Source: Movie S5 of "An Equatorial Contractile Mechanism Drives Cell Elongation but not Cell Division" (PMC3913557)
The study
The authors examine how individual notochord cells of the sea squirt Ciona intestinalis lengthen during embryonic development. The notochord is a rod of 40 cells in single file in the tail; after the cells have lined up, each one elongates along the anterior-posterior axis. The paper follows cytoskeletal proteins in living embryos.

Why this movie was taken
It is part of the live description of the cytoskeleton in these cells, and covers myosin; other movies cover actin. The embryo carries an electroporated construct for notochord expression of mCherry-tagged myosin regulatory light chain (mCherry-MRLC), shown in greyscale; brighter means more tagged myosin. No mutant or drug treatment is mentioned. Single panel, showing a curved row of notochord cells. Each frame is a maximum projection of a confocal z-stack (15 sections, 1 µm each), one stack every 19.8 s; 10 frames, with a printed clock running from 0 to about 2 min 58 s. Scale bar 10 µm. The exact embryonic stage and which end of the row is anterior are not stated for this movie.

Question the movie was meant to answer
How is myosin distributed in elongating notochord cells, and does that distribution change over a few minutes, and if so how?

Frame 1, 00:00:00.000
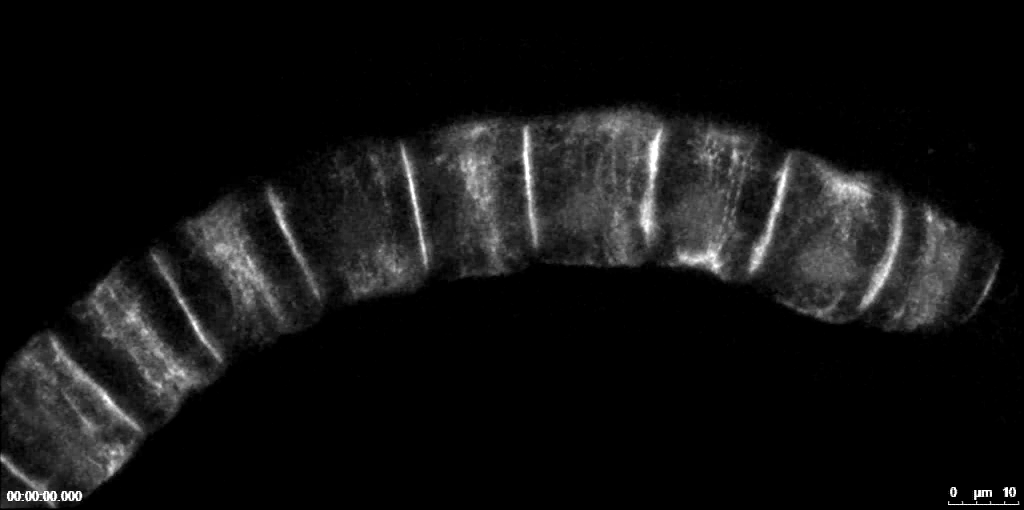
The notochord cells have finished intercalating into single file and now form a stack of drums, each joined to its neighbours by flat lateral faces and bounded by a circumferential basal surface that faces the surrounding sheath. Non-muscle myosin II slides actin filaments to generate cortical tension. In a cell of nearly constant volume, squeezing the circumference should push the two ends apart, and other work describes a basal equatorial actomyosin ring, resembling a cytokinetic ring, in these non-dividing Ciona cells (PMC4612727). mCherry-MRLC shows where myosin is, though not whether it is active.

Myosin is already sorted into two main pools. One lies along the cell-cell contacts as sharp lines; since two membranes meet there, part of that brightness may simply be doubled cortex. The other is a broad band of strands and puncta running around the girth, usually with myosin-poor cortex on either side. The bands vary. Some are compact; the fourth cell from the end in view carries most of its strands near one contact; and the second-to-last, notched cell concentrates myosin where its outer surface dips. A smooth round glow inside several cells is probably a nuclear or cytoplasmic pool, since it lacks strands.

The cells are about 16-18 µm long and 22-23 µm wide, so elongation is probably early. The next three minutes will test whether this cortical myosin is static, flowing or pulsing.

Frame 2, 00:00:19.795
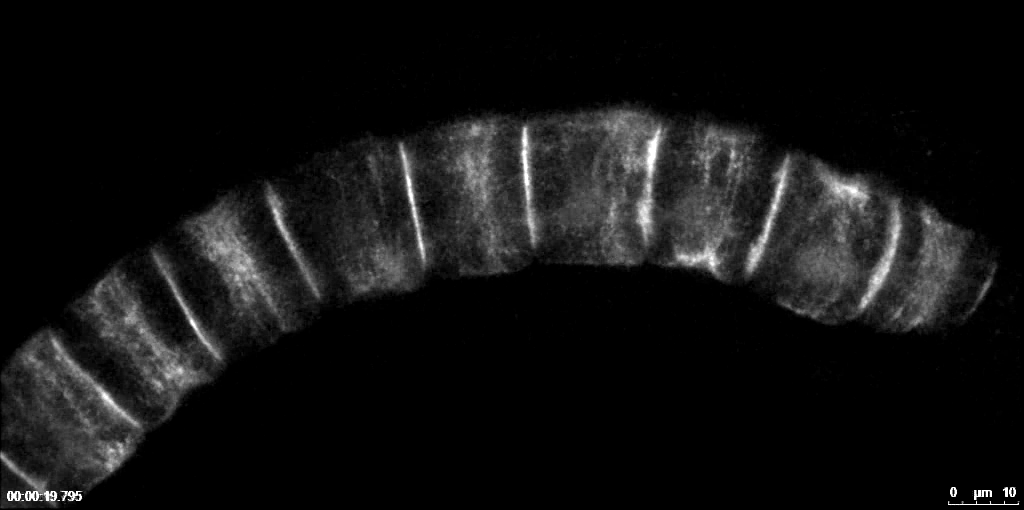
Myosin in the equatorial cortex is already remodelling within 20 s, while the overall pattern of bands and contacts holds. In the third-to-last cell, beside the notched one, two thick strands now stand out on either side of a small myosin-poor gap near the outer side of the curve and are bridged at that edge. The gap was already visible, so the strands have sharpened around it rather than newly formed. The two long beaded strands across the girth beside this group have become fainter. In the notched cell, the thin curved strand near the inner side of the bend has largely faded.

Some fine strands are therefore brief, while the band that contains them lasts longer. In the C. elegans cortex, myosin exchanges with the cytoplasm within about ten seconds (PMC7546906), so exchange, local contraction and sliding could all contribute.

Sliding has some support here. Averaged over the cells, myosin texture on each side of mid-cell moves toward the middle by roughly 0.1 µm, in opposite directions on the two sides, which a common tilt would not produce. One interval is too little to call this a flow. The contact lines and the dense patches at the equatorial edges barely change, and the cells have not measurably lengthened.

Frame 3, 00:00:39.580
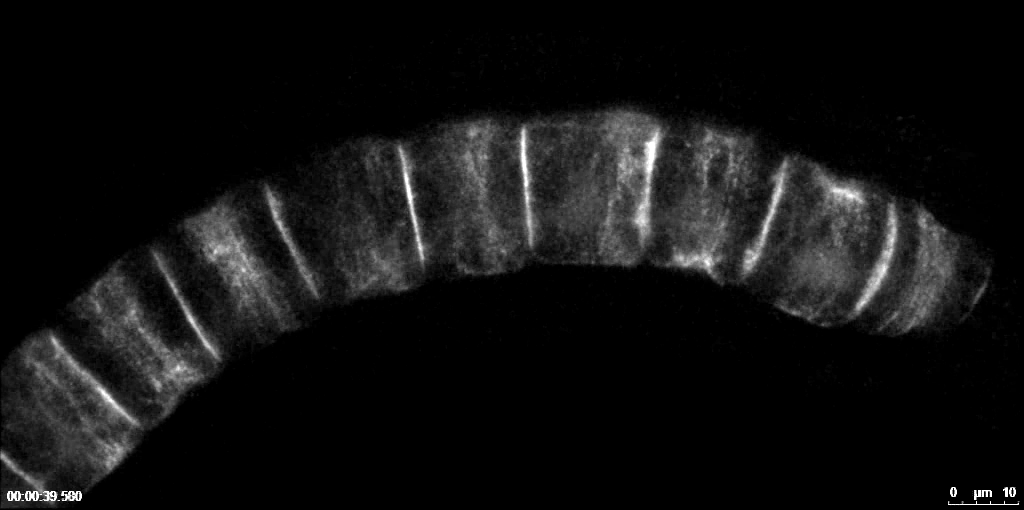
The equatorial myosin keeps reorganising strand by strand, and one band is clearly loosening. In the fifth cell from the end, the dense clump in the outer half of a compact band has thinned and dimmed by about a fifth in this interval, while the adjoining contacts stay bright. Minifilaments have probably left or spread from the clump, though the near surface could also be moving out of the imaged depth.

In the third-to-last cell, the strand on the middle-of-row side of the gap is unchanged, while its partner has become dimmer and more beaded. The gap and its borders therefore persist even as minifilaments are exchanged along them. In the fourth-to-last cell, scattered strands on the inner side of the bend have gathered into one continuous strand slightly farther from the nearby contact.

In the last cell, short thick streaks have given way to thinner, longer arcs around the girth. That cell's far contact is dimming faster than the others, so this end is leaving the imaged depth and the arcs may partly reflect tilt. In the notched cell, the patch at the dip has narrowed to a sharper bar, through local contraction or loss from its flanks. This end of the row moves by less than a micrometre as a unit.

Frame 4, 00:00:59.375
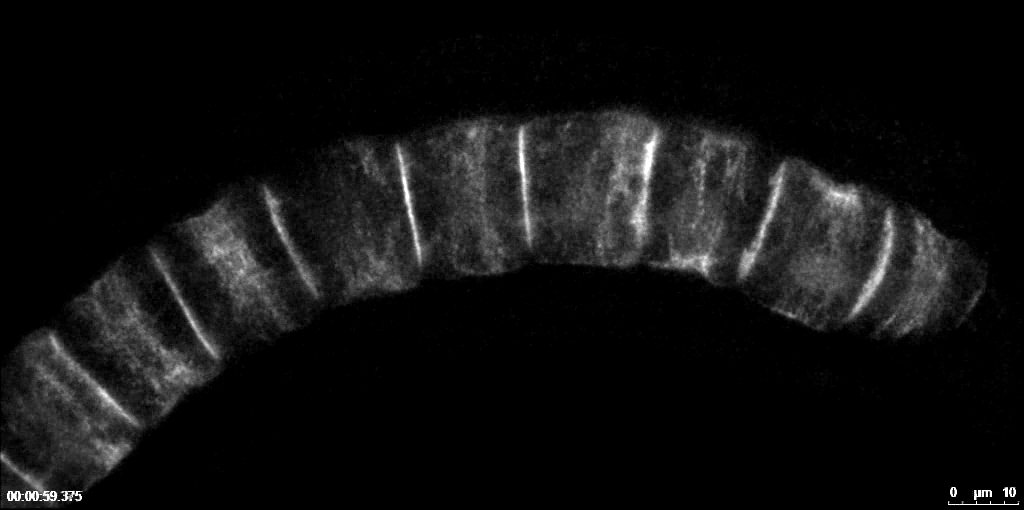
Myosin strands are now moving within their cells as well as changing brightness. In the fourth-to-last cell, the strand on the inner side of the bend lies about 1.5 µm farther from its contact than the equivalent strand did at the start, some 25 nm per second. Control actin bundles in Ciona notochord cells move toward the equator at about 30 nm per second (PMC4612727), so myosin is probably carried with that cortical flow, although a strand could also dissolve and reload beside itself.

In the third-to-last cell, the strand on the middle-of-row side of the gap has lengthened across the girth, while the group on the other side has split into thinner strands. This is a different strand from the long beaded pair that faded earlier, so it gives no evidence that myosin reloads at the same place. In the fifth-to-last cell, the dense clump has faded further into a more even band.

In the notched cell, the bar at the dip has become a shorter core in a more diffuse patch, without a reliable change in the depth of the dip. The last cell's arcs are patchier as its far contact continues to fade from view. The other contacts hold, without measurable elongation.

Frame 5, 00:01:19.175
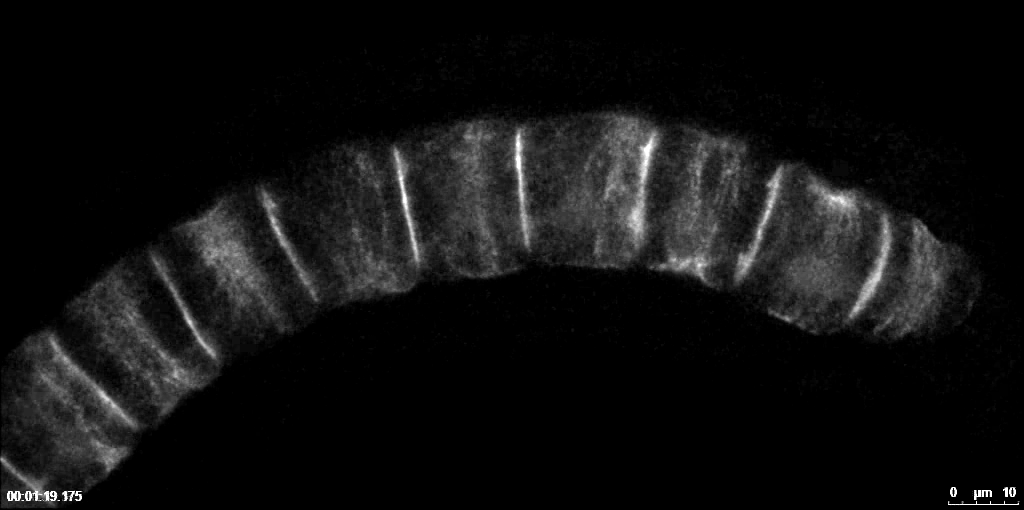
Myosin continues to spread over several circumferential strands rather than building up any one of them. In the third-to-last cell, the lengthened strand has lost continuity in the half nearer the inner side of the bend, while the group across the gap has spread into several thin parallel strands reaching farther around the girth. The gap between them stays open. Minifilament exchange along parallel actin bundles would probably do this, and sliding between bundles is not excluded.

In the fourth-to-last cell, the strand that had been moving away from its contact stops advancing and begins to break up, while myosin between mid-cell and the contact remains dense. This supply side may be replacing strands that fade nearer the middle, though the source of that myosin is not seen.

Several fine parallel strands also become clearer in the sixth cell from the end, so the remodelling is not confined to this end. In the notched cell, myosin stays concentrated at the dip, now with faint strands leading from it around the girth, but the dip has not deepened. The last cell's far contact is now only a trace. The remaining contacts persist, without measurable elongation.

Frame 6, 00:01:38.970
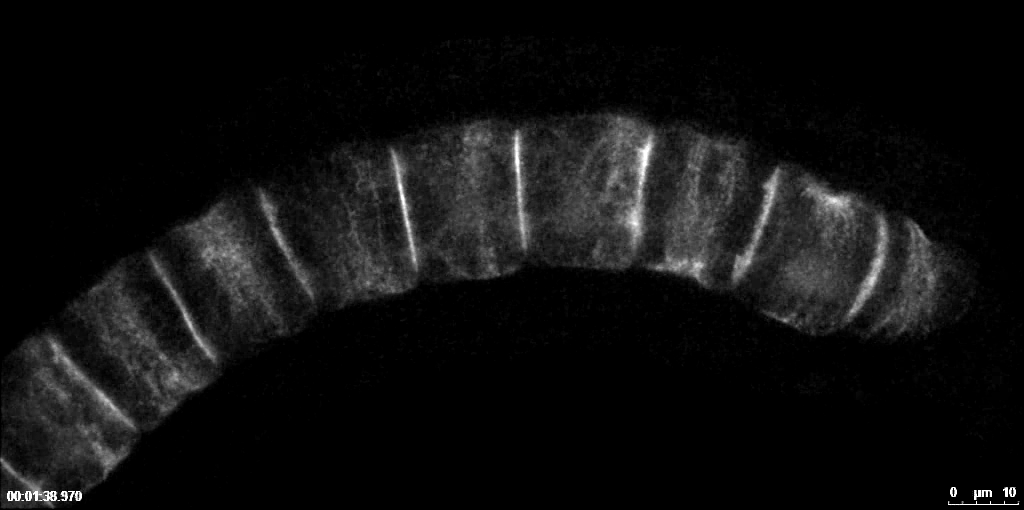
Myosin in the equatorial cortex is again lining up into strands around the girth. In the notched cell, the faint strands leading from the dipped edge have become a distinct fan, with one strand curving away from the dense patch. The patch could therefore be a point where circumferential bundles converge, or simply where the band is seen edge-on. The dip is no deeper, so any tension there is producing no measurable shortening of the girth on this timescale.

In the third-to-last cell, the thin strands on the notched-cell side of the gap have drawn closer to one another, while the strand across the gap keeps its direction. The gap remains. Its long life suggests a real opening in the band, although a fold of the surface could look similar.

In the last cell, the patchy signal has resolved into thin arcs that meet near the outer edge. Minifilaments may be realigning along actin, but this end has nearly lost its far contact from the imaged depth, so tilt may bring the arcs into view. The other contact lines remain in place, though dimmer, and the cells have not measurably lengthened.

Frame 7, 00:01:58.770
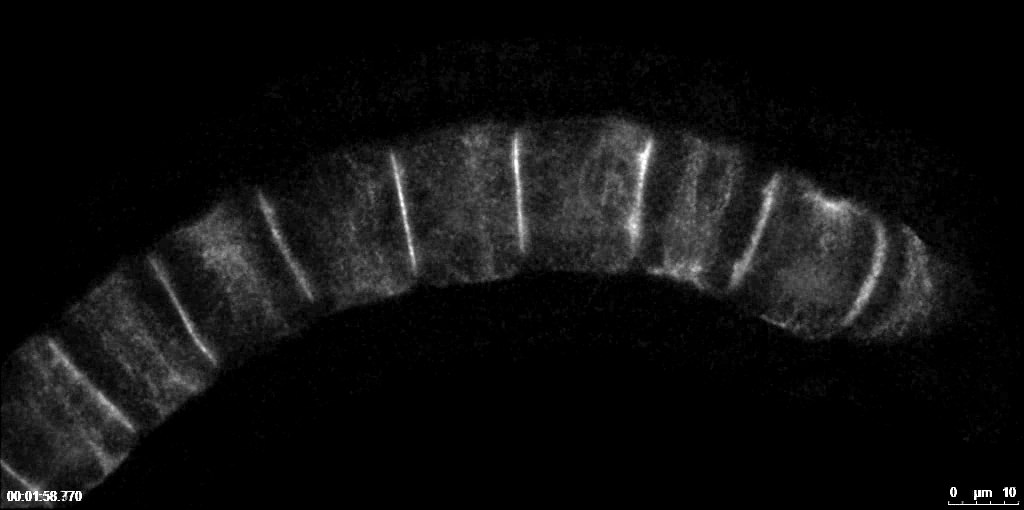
Strands in the notched cell turn over while those of its neighbour persist and move. In the notched cell, the fan has lost its distinct strands within one interval, leaving diffuse signal and a small curl of puncta beneath the dipped edge. The dense patch outlasts it, which weakens my suggestion that the patch is where lasting circumferential bundles converge. It more likely reflects a longer-lived myosin accumulation, or the band seen edge-on. The dip has not deepened.

In the third-to-last cell, the strands on the notched-cell side of the gap have sharpened into a single thin beaded line that curves toward mid-cell at its inner end. Neighbouring bundles were already drawing together there, so coalescence is likely, though fresh loading onto one bundle would look similar. On the inner side of the bend, the dense patch of this cell has been spreading along the equatorial edge toward its contact with the fourth-to-last cell.

In that fourth cell, a small loop of myosin opens close to the same contact. Different cells thus change in different ways, with no sign of a coordinated pulse. The last cell's far contact can no longer be made out. The other contacts hold, and no lengthening is measurable.

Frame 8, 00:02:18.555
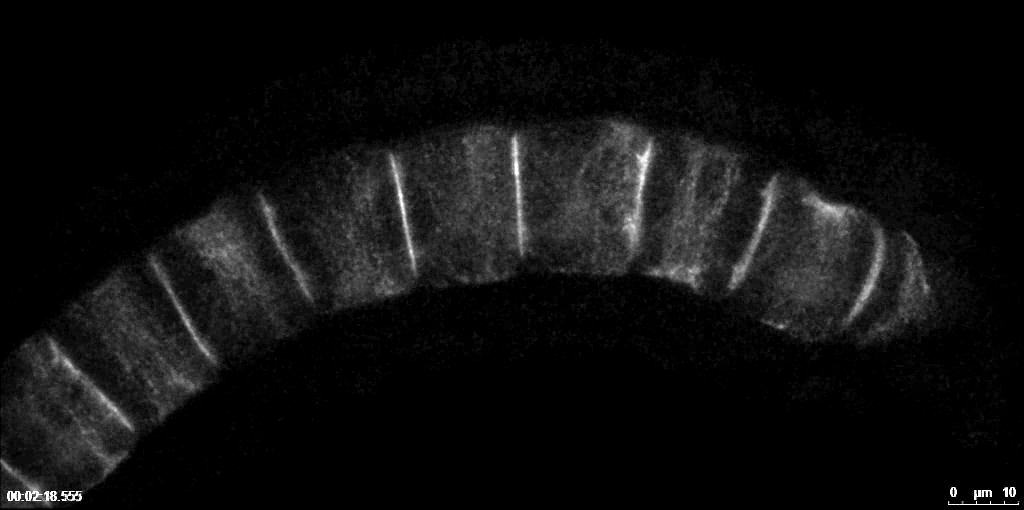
Equatorial myosin changes its fine structure again while its dense edge accumulations persist. In the notched cell, the small curl of puncta has dispersed within one interval. The patch at the dipped edge remains, now more evenly filled and wedge-shaped. Myosin has probably redistributed within this accumulation rather than flowing into it from the curl, since no intermediate position is seen. The round glow deeper in the cell is unchanged in place and is probably the nuclear or cytoplasmic pool rather than part of the band. The dip is not reliably deeper.

In the third-to-last cell, the beaded line beside the gap is less continuous and doubled toward the outer side of the bend. It also lies about 0.4 µm closer to mid-cell, continuing its inward movement; the strand has therefore survived its change in beading. The gap stays open.

In the last cell, the arcs have thinned and a sharper line follows the outer edge. Because the end of this cell has left the imaged depth, that line may be where the tilted cortex passes out of view rather than a new myosin bundle. The other contacts remain in place, and no lengthening is measurable.

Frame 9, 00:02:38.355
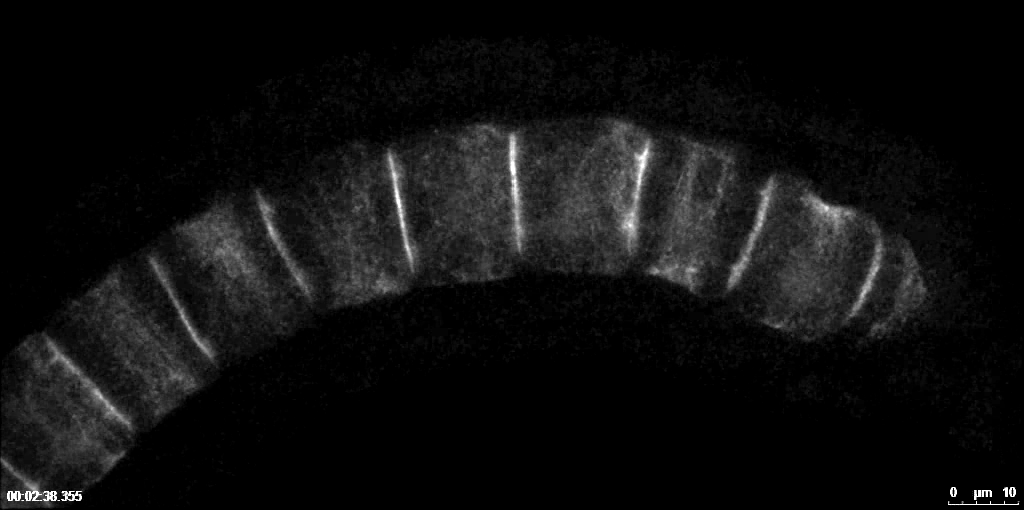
Myosin on both sides of mid-cell again shifts toward the middle, by roughly 0.1 µm per side on average, while the longer-lived accumulations rearrange. In the third-to-last cell, the doubled beaded line has dimmed but has moved nearer mid-cell, and the diffuse strand across the gap has resolved into thin, straight lines. Minifilaments are probably being exchanged along these bundles while the cortex carries them, though focus could sharpen or soften individual lines. At this cell's inner equatorial edge, the myosin patch shows two brighter spots near its ends. Its centre has shifted about 1.5 µm since the start toward the contact with the fourth-to-last cell. Much of the band has drifted the same way, so tilt may contribute.

In the fourth-to-last cell, the long oblique strand nearer mid-cell has faded, while myosin remains dense beside the contact. The bright swelling on that contact is not new.

In the fifth-to-last cell, the once compact band is now a diffuse signal, brightest near the outer edge. The notched cell keeps its patch, with no reliable deepening of the dip. No elongation is measurable.

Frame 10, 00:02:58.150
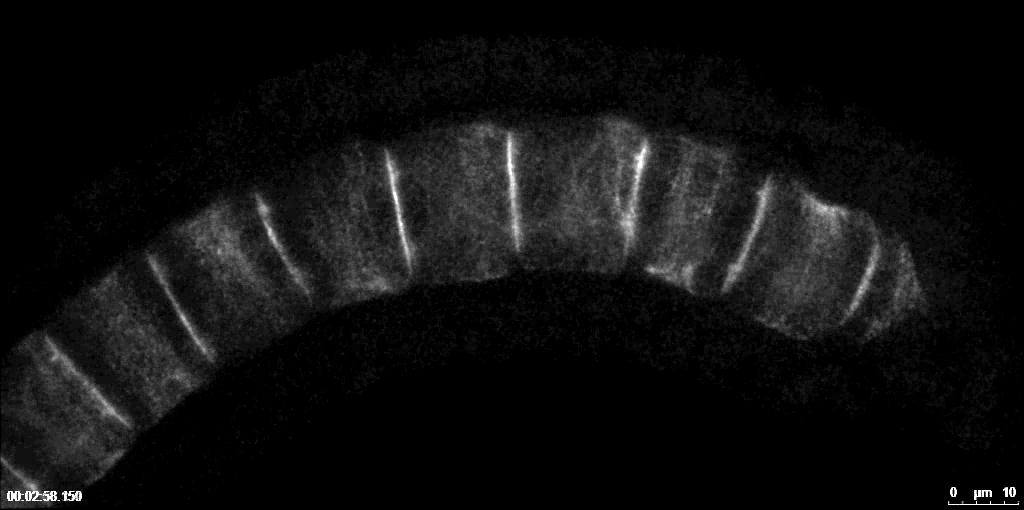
Equatorial myosin rearranges once more with most bands still near mid-cell. In the third-to-last cell, the thin lines have softened into a diffuse band, and the beaded line across the gap now ends in a few puncta partway across the girth. Minifilaments have probably dispersed from those bundles, though focus may contribute. The inner edge patch keeps its two brighter spots. In the fourth-to-last cell, a fine curved strand has separated from the dense myosin beside the contact. In the notched cell, the patch persists, with a faint column of myosin running from it around the girth, but the dip is no deeper.

Over three minutes, then, the bands persist while myosin within them slowly converges. Texture on the two sides closes at about 6 nm per second on average, in six of the seven cells that can be measured. This is slower than control actin bundles in Ciona, about 30 nm per second (PMC4612727), probably because moving strands are averaged with a steadier band. No shared pulse appears. The measurable row is 1.7% shorter in projection, which tilt can explain, so this movie shows no elongation and does not measure force.

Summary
Ciona notochord cells keep non-muscle myosin II in two main cortical pools: lines along their cell-cell contacts and a broad equatorial band of strands and puncta around the girth, usually flanked by myosin-poor cortex. Both are present from 0:00. Within the bands, some strands come and go between frames about 20 s apart; a fan in the notched cell at 1:39 is gone by 1:59. Others last for minutes and move. In the third-to-last cell, strands border a myosin-poor gap from 0:00 to 2:58, and in the fourth-to-last cell a strand moves about 1.5 µm away from its contact in the first minute. Across cells, myosin on the two sides converges on mid-cell at a combined 6 nm per second or so. Minifilaments probably also exchange on circumferential actin, but actin is not seen.

By 2:58 most bands remain near mid-cell, but several are dimmer. The compact band of the fifth-to-last cell disperses, losing over a third of its dense clump in the first minute. Contacts that are not saturated dim by about 30% over the movie, so bleaching is likely; band loss ranges from none to nearly half, so focus or true loss must add to it. The far contact of the last cell fades from view by about 1:59, probably by tilt. No cell measurably lengthens.

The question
Myosin is enriched in an equatorial circumferential band and along the lateral contacts. Over three minutes the overall location changes little, but the band is dynamic: strands exchange, and myosin flows slowly from the contact sides toward mid-cell, without a shared pulse. The flow is clearest on the side of each cell facing the end in view, and is seen in six of seven measurable cells; the fifth-to-last cell does not show it. Tilt would move both sides the same way, so it cannot explain the convergence, though it may cause the asymmetry. Actin in the paper's Movie S3 converges in the same way, and other work describes a bidirectional cortical flow that maintains the ring (PMC4612727). Sampling every 20 s cannot separate carrying of filaments from exchange along the way. The movie does not show whether the band drives elongation.

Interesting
First, a myosin-poor gap stays open in the band of the third-to-last cell throughout, framed by strands. Local tears in the contractile ring are described at 16-18 hours in Ciona (PMC13042197), and this could be one, but it was open at the start and could be a fold or a stable opening. Confidence in the gap is high, in its cause low. Membrane labelling with faster single sections, and laser cuts with recoil measured, would test this.

Second, two neighbouring cells hold dense equatorial patches on opposite sides of the bend. The notched cell's patch sits in a surface dip and holds its place, while its neighbour's spreads and shifts about 1.7 µm toward its other contact. Uneven tension might bend the row there. I am confident of the patches but unsure of the tension and of how much shift is tilt. Imaging with a fixed reference marker and the full cell depth would help.

Third, bands differ between cells, and in some the myosin lies nearer the contact on the side of the end in view. Rings in Ciona form beside the anterior contact and move to the equator (PMC4612727), so these cells may be at different steps of that relocation, with anterior toward this end. That is a guess; reporter levels also vary. Longer recordings with anterior identified would test it.

